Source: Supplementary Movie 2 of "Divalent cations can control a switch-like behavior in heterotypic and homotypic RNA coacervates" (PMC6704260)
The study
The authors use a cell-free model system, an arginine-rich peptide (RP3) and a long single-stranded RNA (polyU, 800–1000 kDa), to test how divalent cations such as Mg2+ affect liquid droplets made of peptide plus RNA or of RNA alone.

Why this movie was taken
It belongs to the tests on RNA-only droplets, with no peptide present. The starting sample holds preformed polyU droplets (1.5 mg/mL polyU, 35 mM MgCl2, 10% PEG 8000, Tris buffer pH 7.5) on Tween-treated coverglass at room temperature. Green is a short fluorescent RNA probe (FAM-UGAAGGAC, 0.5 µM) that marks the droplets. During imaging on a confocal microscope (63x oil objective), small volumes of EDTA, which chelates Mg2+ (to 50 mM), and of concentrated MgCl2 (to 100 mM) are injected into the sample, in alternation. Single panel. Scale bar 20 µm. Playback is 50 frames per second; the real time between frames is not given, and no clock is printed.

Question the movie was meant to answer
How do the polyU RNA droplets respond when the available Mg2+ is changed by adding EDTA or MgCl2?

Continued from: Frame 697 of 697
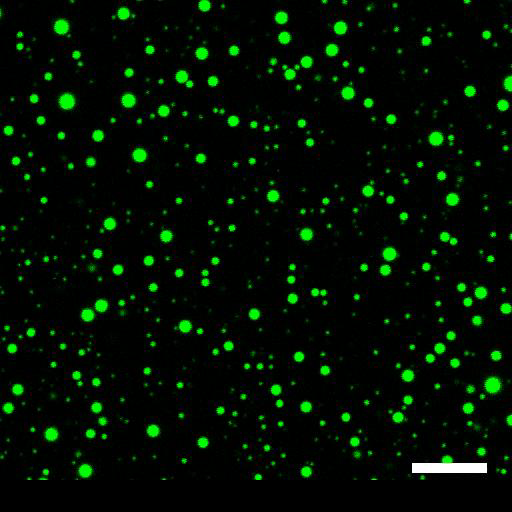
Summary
Long polyU chains repel through their phosphates. Mg2+ probably screens and bridges those charges, and with PEG crowding this lets RNA alone separate into liquid droplets that take up the FAM probe; simulations of short polyU also find that Mg2+ promotes clustering [PMC11785085]. At the start (frames 1–107), about 240 round droplets per field, 1 to 6 µm wide, stand in dark fluid and some coalesce. Around frames 107–111 they vanish and probe glows throughout the fluid, as expected if EDTA stripped the Mg2+. The glow peaks near frame 117, shifts with stirring to about frame 120, fades steeply until about 144, and is even but still slowly falling through 245. At 247 it cuts out within a few scan lines, too abruptly for chemistry, so a focus jump or a break in recording is likely. Tiny spots that stay in place appear from about frames 289–293, with the first clear larger droplet by 293, probably because added MgCl2 exceeded the chelator. Through frame 697 droplets accumulate, largely by settling from above, and coarsen by fusion (for example by 425, 467 and 587). Real time is unknown.

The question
The movie largely answers it: polyU droplets dissolve and later re-form without peptide, as expected if available Mg2+ controls condensation. Frames 107–115 show loss of droplets and release of probe; frames 289–697 show the return, and the fusions show that the rebuilt droplets are liquid. The authors' legend puts the EDTA addition at about 2 s of playback, near frame 100, which matches the disturbance at frame 99 and the dissolution by 111; it gives no time for MgCl2. Mg2+ itself is not measured, and there is no buffer-only injection here. Only one full cycle is visible, so repeatability is untested. Dissolution looks faster than recovery, but mixing, settling, focus and a possible recording break at 247 prevent a comparison of rates. Frames 120–245 show no lasting droplet, although condensates outside the optical section would be missed.

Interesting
First, the dissolved probe glows brighter than the droplets it came from: the whole field exceeds the original droplet interiors by roughly a quarter to a third at frames 115–117, although those droplets covered only about an eighth of the field or less. Pixel noise at equal brightness is unchanged, so a change in detector gain is unlikely. FAM may be quenched inside condensates, settled droplets may have released a concentrated layer, or pH may have changed. Confidence: high for the excess, low for the cause. Test with fluorescence lifetime, a pH-insensitive dye and z-stacks.

Second, rebuilt droplets start near the original brightness (frame 321), then brighten together to more than double and saturate by about frame 400, whether they landed early or late. This shared rise suggests Mg2+ mixing in, packing RNA more densely or strengthening probe partitioning, rather than ageing of single droplets; focus or settings could contribute. Confidence: moderate for the rise, low for the cause, and its final size is hidden by saturation. Test with labelled polyU, lower fixed gain and photobleaching recovery across Mg2+ levels.

Third, many tiny condensates near the glass persist from about frame 293 while larger droplets arrive nearly full-sized. They may nucleate on or stick to the glass, with slow exchange of long RNA limiting Ostwald ripening. Confidence: moderate for persistence, low for cause. Test with z-stacks, different coatings and shorter polyU.

